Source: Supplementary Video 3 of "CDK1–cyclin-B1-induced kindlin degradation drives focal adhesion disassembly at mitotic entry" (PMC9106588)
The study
The authors ask how adherent cultured cells change their attachment to the substrate and their shape around mitosis, and what role kindlins play. Kindlins are adaptor proteins that activate integrins, the receptors in focal adhesions.

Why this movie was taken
It is one of a set comparing fibroblasts with normal or mutant kindlin-2. These are immortalised mouse fibroblasts whose own kindlin-1 and kindlin-2 genes were deleted and which express EGFP-tagged kindlin-2 S181D (label K2-S181D). Aspartate replaces serine 181, to mimic a phosphorylated serine. Cells sit on fibronectin. They were held at the G2/M border with the CDK1 inhibitor RO3306 for about 20 h, then washed; filming starts immediately after release. Imaging is phase contrast, so grey levels show cell shape and no fluorescent marker is seen. Left: wide field with a white box; right: the boxed area enlarged. Printed clock 0 to 195 min, one frame every 5 min. Scale bars 50 µm (left), 30 µm (right).

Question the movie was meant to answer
How do cells with this kindlin-2 variant behave after release from the block, in shape, attachment and division, and with what timing?

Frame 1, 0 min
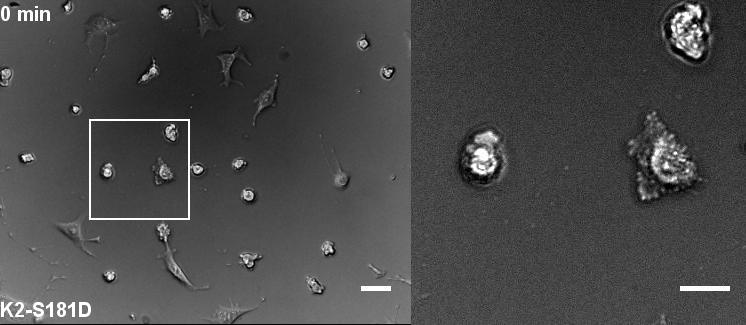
These fibroblasts hold onto fibronectin through integrins, which kindlin and talin activate by binding their β-subunit tails; the resulting focal adhesions link matrix to actin and support flat spreading. In other adherent cells, adhesions shrink in G2, CDK1 activation then drives mitotic rounding, and daughters re-spread as they exit mitosis. Here EGFP-kindlin-2 S181D must do the work of the deleted kindlin-1 and -2, so the movie tests whether a permanent phospho-like charge at that site alters attachment, rounding, or division once RO3306 is washed out.

At release, attachment is already poor in much of the population. Many cells are compact and phase-bright, meaning thick and retracted, while a minority remain flat, some with long, thin processes. The enlarged area holds two compact cells and one partly spread cell with a ragged, knobbly margin, suggesting retraction or blebbing around limited contacts.

Because CDK1 has only just been freed, this rounding probably isn't ordinary mitotic rounding; weak integrin-mediated adhesion at the G2 border would fit. Incomplete arrest or sick cells after 20 h in inhibitor could also explain it. Phase contrast cannot show focal adhesions or confirm cell-cycle stage, so cleavage or re-spreading in later frames will be the test.

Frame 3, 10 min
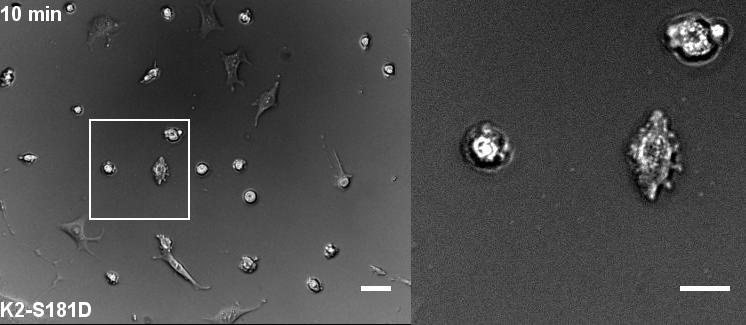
The poorly attached cells are contracting further, while the well-spread ones hold their grip. In the enlarged area, the partly spread cell gives up its broad triangular footprint within 5 min and becomes a narrow spindle, still drawn out toward two ends and studded with knobs that change from frame to frame. Those knobs are probably blebs, where myosin-driven pressure pushes membrane off the actin cortex, though 5-min sampling is too slow to follow single ones. The left compact cell draws in a side lobe and rounds up, and the upper one also becomes rounder and puts out a bright bulge that persists from 5 to 10 min.

Contraction against few integrin anchors would explain this retraction. CDK1, which rebounds within minutes of RO3306 washout in other cells, may now be adding mitotic rounding; disturbance from the wash or early cell death could also produce blebbing. No cell has cleaved, and flat neighbours barely change, so the response is uneven across the population.

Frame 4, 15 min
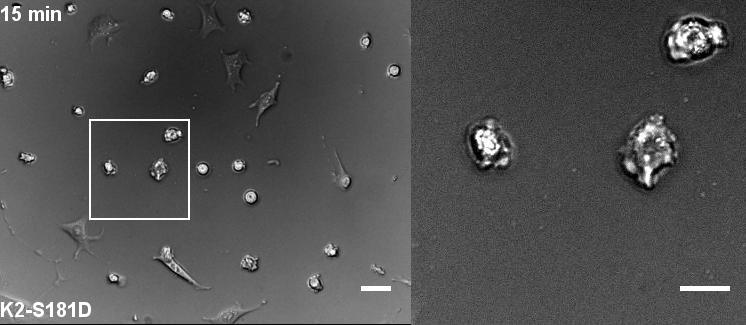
The partly spread cell keeps losing its hold, now from its ends: it shortens along its long axis, widens and brightens into a compact, lumpy body, so it is becoming thicker. A bright, tapered strand still reaches its lower tip, probably a last attachment resisting cortical tension. Its many small knobs give way to fewer, broader bulges, as expected if contraction keeps driving blebs while the cell comes off the fibronectin.

The left compact cell is lobed again, so the rounding I noted at 10 min was a passing shape, not stable mitotic rounding. The upper cell's discrete bulge has broadened into an irregular flank. This restless surface suggests a contractile cortex with few integrin anchors, though early death could look similar. Some neighbours outside the box stay smooth and round, and are better candidates for mitosis. Flat cells still hold their spread shape, and no cell has cleaved.

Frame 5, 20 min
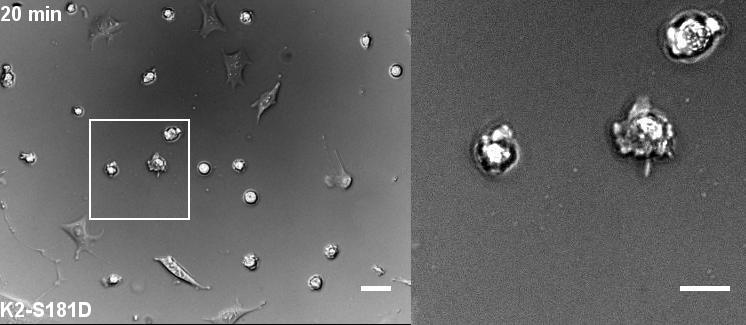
The partly spread cell is still contracting but hasn't given up the substrate: its body shifts about 10 µm away from its lower tip, where the tapered strand thins into a narrow fibre. This supports my reading of the strand as a lingering attachment, probably now a retraction fibre, although its tip also moves inward, so the anchor is slipping or peeling. On the opposite side the cell extends a pale, broad lobe, thinner than the body. That could be a lamellipodium trying new fibronectin contacts or a large bleb; whether it flattens or is withdrawn should tell.

The left compact cell rounds again but carries a bright bulge on top, while the upper cell keeps bulges around a rounder body. Such shape cycling fits a contractile, weakly anchored cortex better than settled mitotic rounding. Outside the box, a long-tailed cell puts out a flat lobe beside its body, so some cells can still protrude. No cell has cleaved.

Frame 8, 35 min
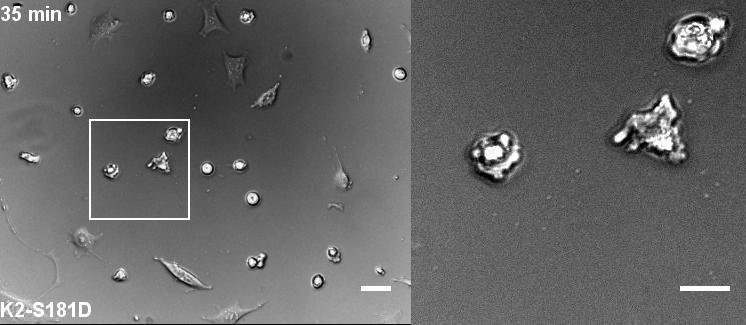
The partly spread cell doesn't turn its new lobe into a stable foothold. Within 5 min the pale lobe is replaced by two knobs and the lower fibre is gone, so the last thin anchor has been released or reeled in. The cell then bristles with short, finger-like bulges, and by 35 min it has drawn into a bright, three-armed shape. The arms may be brief new contacts pulled tight by actomyosin, but the body stays thick, so this isn't productive spreading. It argues against a lasting lamellipodium at 20 min.

The left cell lengthens, then rounds up again with small blebs around its rim. Outside the box, the long-tailed cell withdraws its flat lobe within 5 min, and a flat lower-left cell begins to pull in. Protrusion therefore works, while holding on seems to fail, consistent with weak integrin anchorage. Several cells right of the box have become smooth, steady spheres since 10 to 20 min and remain undivided; they are the best mitotic candidates so far. One lower cell is now multilobed, but blebbing could explain that as well as cleavage.

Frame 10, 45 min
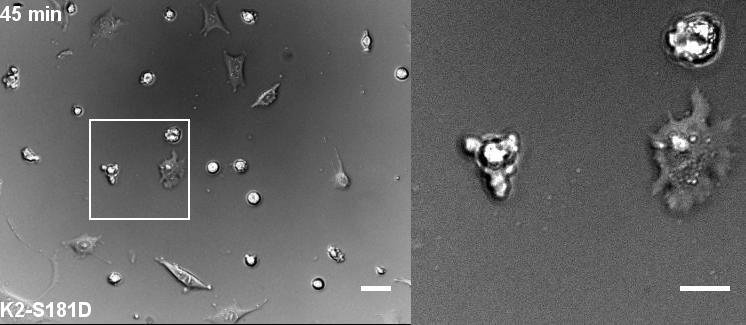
The partly spread cell reverses course and spreads over the fibronectin. At 40 min pale lobes push out from the base of its bright body, and by 45 min most of the body has flattened into a thin sheet with pointed processes around its edge, roughly 75 µm long, leaving only small thick patches. Actin-driven protrusion has probably gained enough integrin contacts to outpull cortical tension. My earlier view that this cell cannot hold on was therefore too strong: kindlin-2 S181D may support rapid but unstable attachment. Such ordered spreading also makes early death less likely here. Because no cleavage came first, this isn't re-spreading of daughters after division.

The left cell instead throws out three clustered bulges around a rounded centre, while the upper cell draws in its bulge and rounds up. The multilobed lower cell collapses back into one compact body, so its lobes were probably blebs, not daughters. The smooth round cells remain undivided.

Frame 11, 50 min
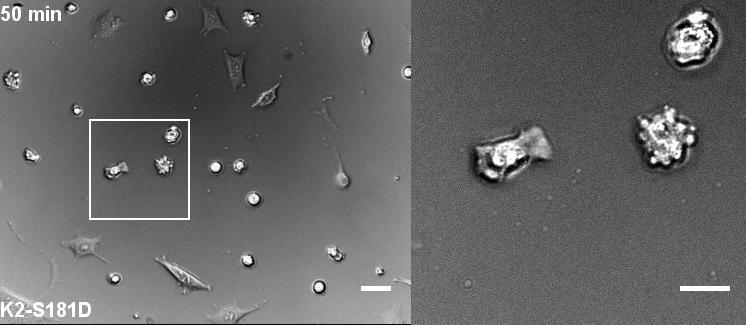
The spread cell loses its hold almost at once: the roughly 75 µm sheet collapses within 5 min into a thick body about half as long, covered in round knobs. Its integrin contacts probably formed quickly but never matured enough to resist actomyosin tension, so most of the edge let go together. The knobs are probably blebs, and the freed membrane may help supply them. This supports my idea of rapid but unstable attachment. It fits ordinary mitotic rounding poorly, since that usually leaves a smooth sphere tethered by retraction fibres, and none are visible here. Dying cells also bleb, so whether this one spreads again matters.

The left cell does the opposite, replacing its clustered bulges with a thin, fan-shaped sheet about 20 µm across, probably a lamellipodium. Neighbours therefore switch between blebbing and spreading independently, which argues against a shared disturbance. The upper cell bulges again; flat cells keep their grip, and the smooth round cells remain undivided.

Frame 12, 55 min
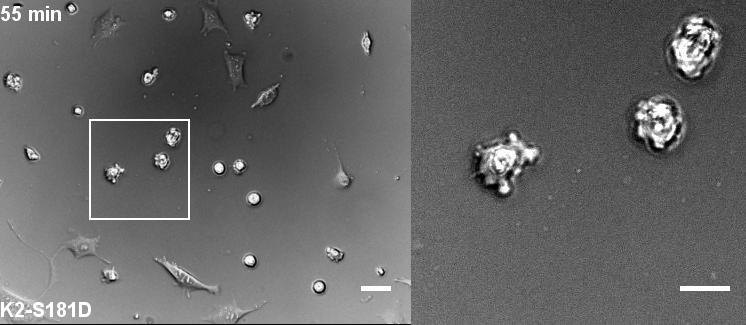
The left cell can't keep its new foothold: the fan-shaped sheet is withdrawn within 5 min and replaced by a thick body with several rounded bulges. Its contacts probably failed before they could mature, and cortical contraction then drove blebbing. A second cell thus repeats the spread-and-collapse cycle, strengthening the case for rapid but unstable attachment.

The previously spread cell compacts further. Its many separate knobs give way to broader lumps on a rounder body that shifts about 10 µm toward the upper cell, so it is probably held only loosely. The upper cell stays rounded and lumpy.

Outside the box, the long-tailed cell keeps its process at about the same length, so at least one of its anchors is holding. A compact cell above the box pushes out a side lobe, while three spheres, two to the right of the box and one at the lower right, stay smooth and undivided. That steadiness under the same conditions is what separates likely mitotic rounding from the restless blebbing in the box. Most flat cells hold their spread shape.

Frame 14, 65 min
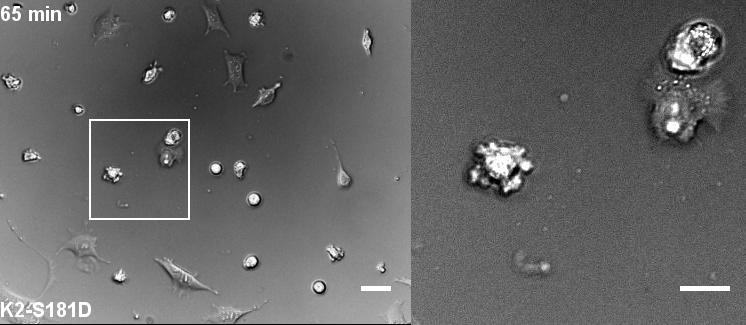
The previously spread cell flattens abruptly. It is still thick and lumpy at 60 min, but by 65 min it is a pale, grainy sheet about 45 µm across, with two bright central patches and a thin, faintly ribbed fringe on one side. The fringe favours a second spreading attempt, with actin protrusion briefly outpulling the contractile cortex through new integrin contacts. That would extend the spread-and-collapse cycle, again without cleavage. Lysis remains possible: a ruptured cell also loses phase brightness, and small bright granules lie beside this one. Renewed contraction would show it is alive.

The left cell gains no lasting foothold; its bulges rearrange into short knobs around the whole body. The upper cell elongates, then takes on a smoother oval outline, so its blebbing may be easing, though its roundness has been transient before. Outside the box, one of the paired round cells becomes lopsided and elongated, while its neighbour stays smooth. About an hour after release, I still see no cleavage.

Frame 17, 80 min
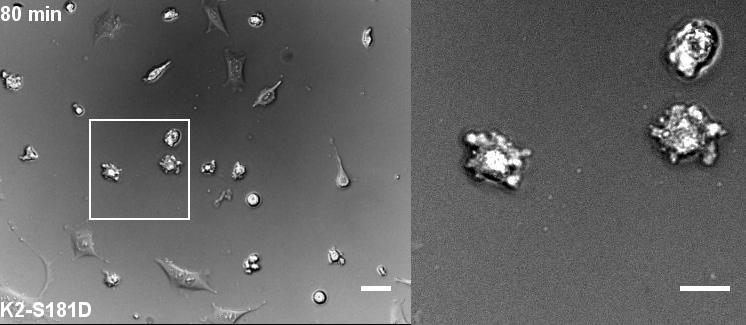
The spread cell is alive and repeats its cycle. It keeps advancing until 70 min, when broad thin lobes and pointed processes reach about 65 µm across, then contracts by 75 min into a thick, ruffled body that is ringed with knobs by 80 min. Recovery of a thick, active body rules out the lysis I considered at 65 min. Its flat phases peak about 25 min apart (45 and 70 min), so integrin contacts can repeatedly support actin-driven spreading but probably give way to actomyosin tension before they mature.

The left cell extends short arms, widest at 75 min, then pulls them back into knobs. The upper cell stays thick and becomes lopsided, so its smoother outline didn't last.

Outside the box, a sphere that had been smooth for nearly an hour abruptly throws out several lobes at 80 min. Such a sudden end to a long, quiet rounding is more like mitotic exit than chronic blebbing, because the cortex blebs strongly in anaphase and cytokinesis; whether two daughters form should tell. A lower round cell likewise becomes several unequal lobes. A compact cell above the box does the opposite and stretches into a spindle, so it finds footing. Other round cells stay undivided, and most flat cells remain attached.

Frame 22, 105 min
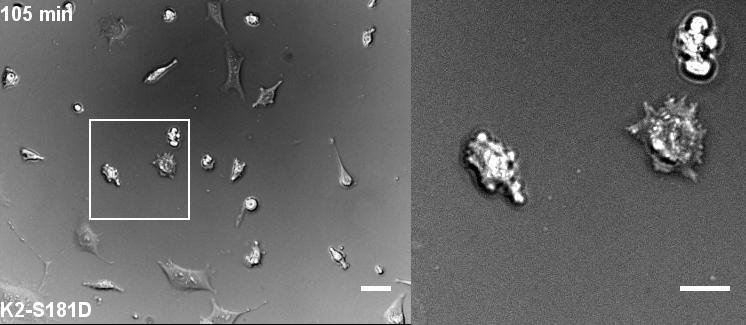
The spread-and-collapse cell completes a third cycle: pale lobes probe several sides from 85 to 95 min, then by 100 min it flattens into a broad fan with long, pointed processes. By 105 min the fan is gone, leaving a thicker, spiky body. Flat phases at 45, 70 and 100 min suggest recurring integrin-supported protrusion that contractility overcomes before adhesions mature.

The left cell extends arms at 85 min but ends as a knobbed body with a beaded tail. The upper cell, compact until 100 min, abruptly becomes elongated with deep clefts between unequal lobes, either blebbing or early cleavage.

Outside the box, the former sphere right of it draws out by 90 min into two unequal bodies joined by a neck, then pulls back together. That looks like attempted cleavage that doesn't hold, though large blebs are possible; in other fibroblasts, mitosis without integrin adhesion is slow and often fails to complete cytokinesis (PMC9030014). Another sphere detaches and drifts after 85 min, and what is probably the same cell has two equal lobes at 95 min, so it may be cleaving while adrift. The lower multilobed cell gathers itself and pushes out arms by 105 min, and a formerly compact lower-left cell stays elongated from 95 min, showing that some contacts can last longer.

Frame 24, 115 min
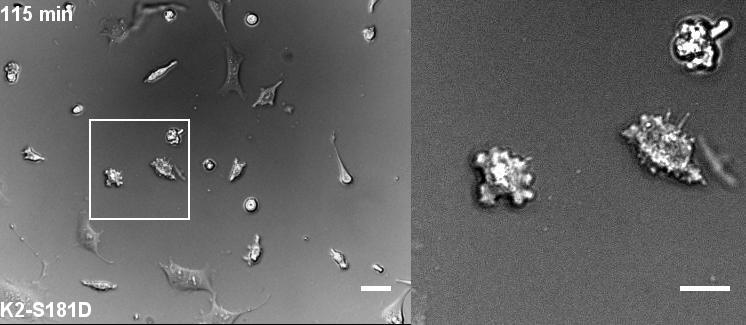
The spread-and-collapse cell keeps contracting, but more slowly and less evenly than after earlier spreads, so some contacts probably outlast others. Its spiky edge draws in by 110 min while a process about 20 µm long reaches out on one side. By 115 min that process is a short, thick taper on a knobbed, elongated body. Two thin fibres remain where the edge withdrew, probably retraction fibres on surviving integrin contacts, although filopodia could look similar. The blurred strand alongside is probably drifting debris, not a cell process.

The upper cell's clefts do not resolve into daughters: its lobes merge into a compact, lumpy body with one finger-like bulge, so blebbing explains them better than cleavage. The left cell retracts its tail, tries several short arms, then rounds up with knobs all round.

Outside the box, a cell near the top edge that had blebbed since release loses all its lumps and is a smooth sphere by 115 min. A uniform, tense cortex of this kind is what mitotic rounding produces, so this cell may be entering mitosis late. The left-edge cell turns multilobed, and flat cells stay attached. Nearly two hours after release, no settled pair of daughters is visible.

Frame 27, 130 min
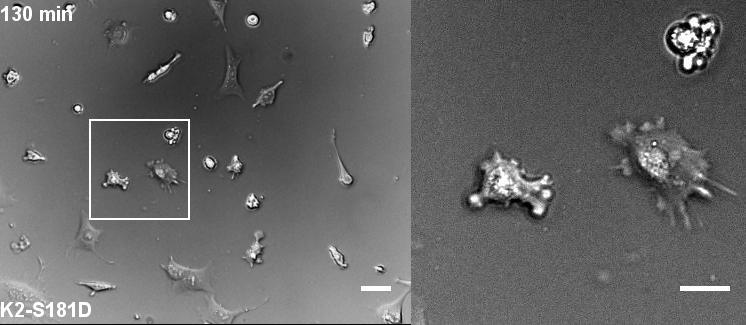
The spread-and-collapse cell begins a fourth cycle: still thick and knobbed at 120 min, by 125 min it flattens and sends two broad, pale lobes out on one side. By 130 min the body is still thin, but those lobes have given way to a fringe of straight fibres and ragged processes. The fibres are probably retraction fibres on surviving integrin contacts, so withdrawal may already have begun, though filopodia could look similar. Flat phases now recur every 25 to 30 min, suggesting a repeating imbalance between actin protrusion and contractility rather than random failure.

The left cell extends four arms, draws them in by 125 min, then puts out new ones with rounded, bleb-like tips. The upper cell swaps its finger-like bulge for a cluster of round blebs.

Outside the box, a cell that stayed a smooth sphere from about 10 to 115 min develops a peak at 120 min and is deeply lobed by 125 min, without parting into two. If that sphere was mitotic, the cell is leaving mitosis after a very long arrest and failing to cleave; late blebbing or early death could look alike. The top-edge sphere stays smooth. Most flat cells hold on.

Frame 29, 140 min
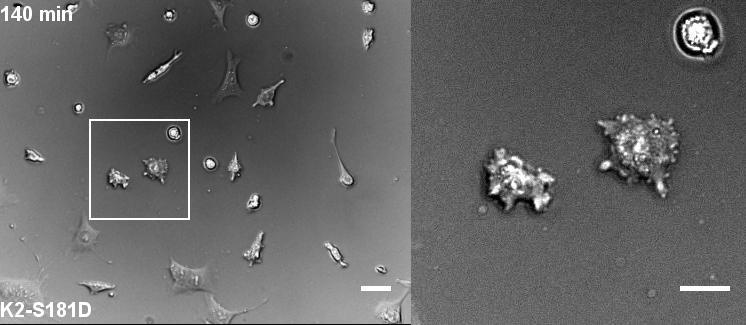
The spread-and-collapse cell ends its fourth flat phase, but this time contraction stalls partway. By 135 min its thin sheet and straight fibres have drawn in to a thicker body edged with small knobs, which supports my reading that withdrawal had already begun at 130 min. Three short processes then keep roughly the same positions through 140 min while the body stays about 40 µm across, so a few integrin contacts are probably resisting actomyosin tension. The left cell pulls in its arms and becomes knobbed again.

The upper cell takes back its bleb cluster between 135 and 140 min and becomes a nearly smooth, strongly refractile sphere. A more uniform cortex, as in mitotic rounding, could explain this, but its earlier smooth phases were transient and it may simply be between bouts of blebbing.

Outside the box, the top-edge cell has now been a smooth sphere for 25 min without blebbing, a steadiness that favours mitosis. The spindle-shaped cell above the box stays stretched out but shows a notch between two bright bodies, so it may be narrowing at its middle. The left-edge cell also becomes rounder. No cell has cleaved cleanly, and most flat cells stay attached.

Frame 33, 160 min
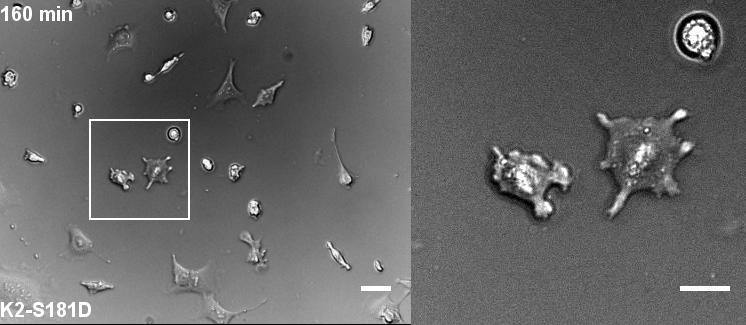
A cell finally divides: the smooth sphere near the top edge, round since 115 min, splits at 145 min into two similar bodies joined by a narrow waist. They stand farther apart with irregular edges at 150 and 155 min, then lie against each other at 160 min, probably daughters beginning to test the substrate. About 30 min of quiet rounding followed by a two-way split fits mitosis and cleavage much better than blebbing, though DNA is not visible.

In the box, the spread-and-collapse cell now holds its grip. It flattens by 145 min, loses most of its knobs, and stays spread through 160 min, about 60 µm across including its arms. Its edges curve inward between persistent arms, the shape expected when actomyosin tension is borne by a few discrete integrin anchors. This outlasts earlier flat phases, so some contacts have probably matured, or contractility has eased. The left cell makes a similar concave edge at 150 min, but its corners swell into blunt knobs. The upper cell stops blebbing and stays round and undivided, with a small bulge.

The spindle-shaped cell above the box becomes a dumbbell at 160 min, two bodies linked by a thin bridge. Because it never rounded first, ordinary mitotic cleavage is doubtful; a lasting link between earlier daughters is possible.

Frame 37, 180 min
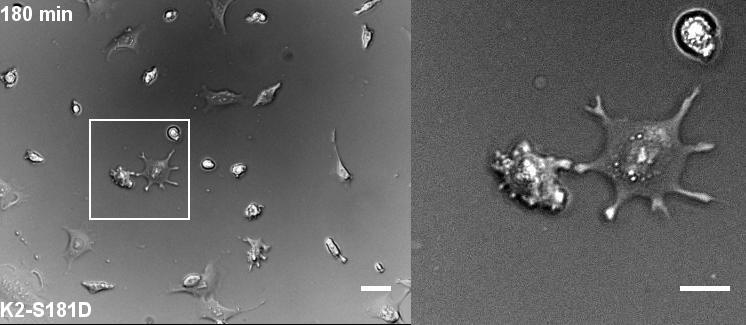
The spread-and-collapse cell has settled into durable attachment: its flat phase, begun at 145 min, has lasted 35 min, and it grows from about 60 to 80 µm across. Its arms lengthen and thin while the edges between them curve inward more deeply, so discrete integrin anchors probably now carry actomyosin tension. One upper arm forks, and another reaches the left cell at 170 min, then draws back slightly. K2-S181D therefore doesn't rule out sustained adhesion, and since this cell neither held a smooth sphere nor divided on film, its spreading is probably not mitotic exit.

The left cell extends short prongs but stays thick and knobbed; the upper cell remains a nearly unchanging, bulged sphere.

Outside the box, the two bodies from the top-edge division stay pressed together and by 180 min push out a thin fringe, so the daughters are re-spreading only slowly. The dumbbell cell above the box goes the other way: its two bodies draw together by 170 min and look like one by 175 min, so that separation was not completed. A flat cell near the bottom contracts from about 165 min into a smooth oval body beside a thin sheet, perhaps mitotic rounding over or next to another cell. Below, a lobed cell sprouts several arms, showing that protrusion isn't unique to the boxed cell.

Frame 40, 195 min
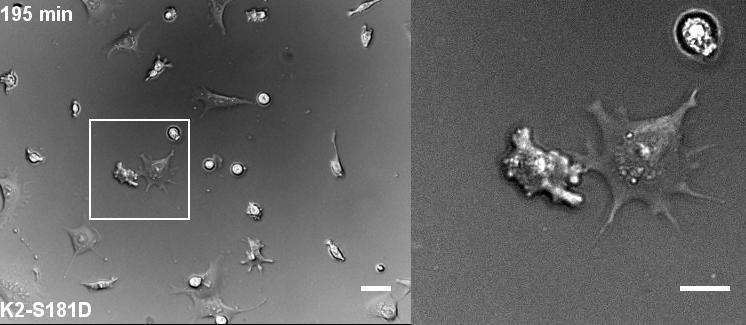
The spread-and-collapse cell consolidates its hold, staying flat for 50 min now. Its blunt, bright arm tips thin by 190 min into tapered processes, while the sheet between them stays taut and concave. Integrin anchors at the tips are probably bearing actomyosin tension. The left cell meets one arm again at 185 min but stays thick and knobbed, so neighbours on the same fibronectin still differ in grip. The upper cell remains round and undivided.

Outside the box, a spindle-shaped cell beside a flat neighbour rounds within 5 min and is a smooth sphere by 190 min. The oval body near the bottom also becomes rounder, a cell at the bottom edge rounds up, and a formerly spread cell right of the box loses its lumps and is smooth by 195 min. These are good late mitotic-rounding candidates, though detachment could look similar. The two top-edge daughters lie side by side and send out short processes, still far from flat 50 min after cleavage.

By 195 min I have seen one convincing cleavage, at 145 min, and other long-lived spheres that became lobed without settling into separate daughters. In this variant attachment is mostly unstable, sustained spreading is possible, and mitosis, where it occurs, is often late or untidy.

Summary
Kindlin-2, with talin, activates integrins so that adhesions can anchor a contractile actin cortex to fibronectin. With K2-S181D, roughly two-thirds of cells were already compact at 0 min, while a minority stayed flat. Many blebbed and changed shape; a few formed steady spheres. The boxed cell contracted over the first 35 min, spread abruptly at 45 min and collapsed by 50 min. It flattened again around 65–70, 100 and 125–130 min, each time contracting at least partly, then stayed spread from 145 min, reaching about 80 µm (by the enlarged panel's bar, which differs from the wide-field bar by about a fifth). Its contacts probably first yielded to actomyosin tension and later bore it. The left cell kept protruding and withdrawing; the upper cell blebbed until 135 min, then became an almost unchanging sphere. Outside the box, one sphere (115–140 min) cleaved at 145 min, and its daughters stayed together and re-spread slowly. Two others, round for about 1 h and nearly 2 h, became lobed at 80 and 120–125 min without settling into separate daughters. A drifting sphere was two-lobed at 95 min. Several attached cells rounded only after about 160 min.

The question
The movie answers partly. Attachment is poor in many cells before release (0 min), blebbing and brief footholds dominate (35, 65, 130 min), yet lasting spreading is possible (145–195 min). Division can occur: one convincing cleavage at 145 min, with doubtful attempts at 85–95 min. In the matched wild-type movie most cells are flat at 0 min; the boxed cell there rounds by 5 min, cleaves by 30 min and has re-spread by 80 min, and many neighbours cleave between 30 and 75 min. K2-S181D cells therefore look less attached from the start, and their divisions rarer, later and less tidy. This rests on one field per variant, and phase contrast shows neither DNA, adhesions nor kindlin level. CDK1 inhibition itself shrinks adhesions in HeLa cells (PMC6122981), but wild-type cells given the same block mostly stayed spread, so the drug alone is an unlikely cause.

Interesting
First, one cell flattened roughly every 25–30 min before stabilising. This could reflect feedback between protrusion, adhesion maturation and contractility. The repeated switching is certain, but a true rhythm is doubtful from one cell. Faster imaging of paxillin and myosin, with mild ROCK inhibition, would test whether contraction ends each flat phase.

Second, some spheres lasted 1–2 h and then lobed, against 20–25 min from rounding to cleavage in two wild-type cells I followed. Weak integrin signalling is a plausible cause: non-adherent fibroblasts are slow in early mitosis and often become binucleate (PMC9030014). That these spheres were mitotic is likely but unproven, and dying cells also bleb. Labelled chromatin and a CDK1 reporter would separate arrest, failed cytokinesis and death.

Third, flat and compact cells coexist on the same fibronectin, and boxed neighbours switch state independently. The variation is clear; differing K2-S181D levels or cell-cycle stages are guesses. Measuring EGFP and a cell-cycle reporter in each cell, alongside spread area, would separate them.

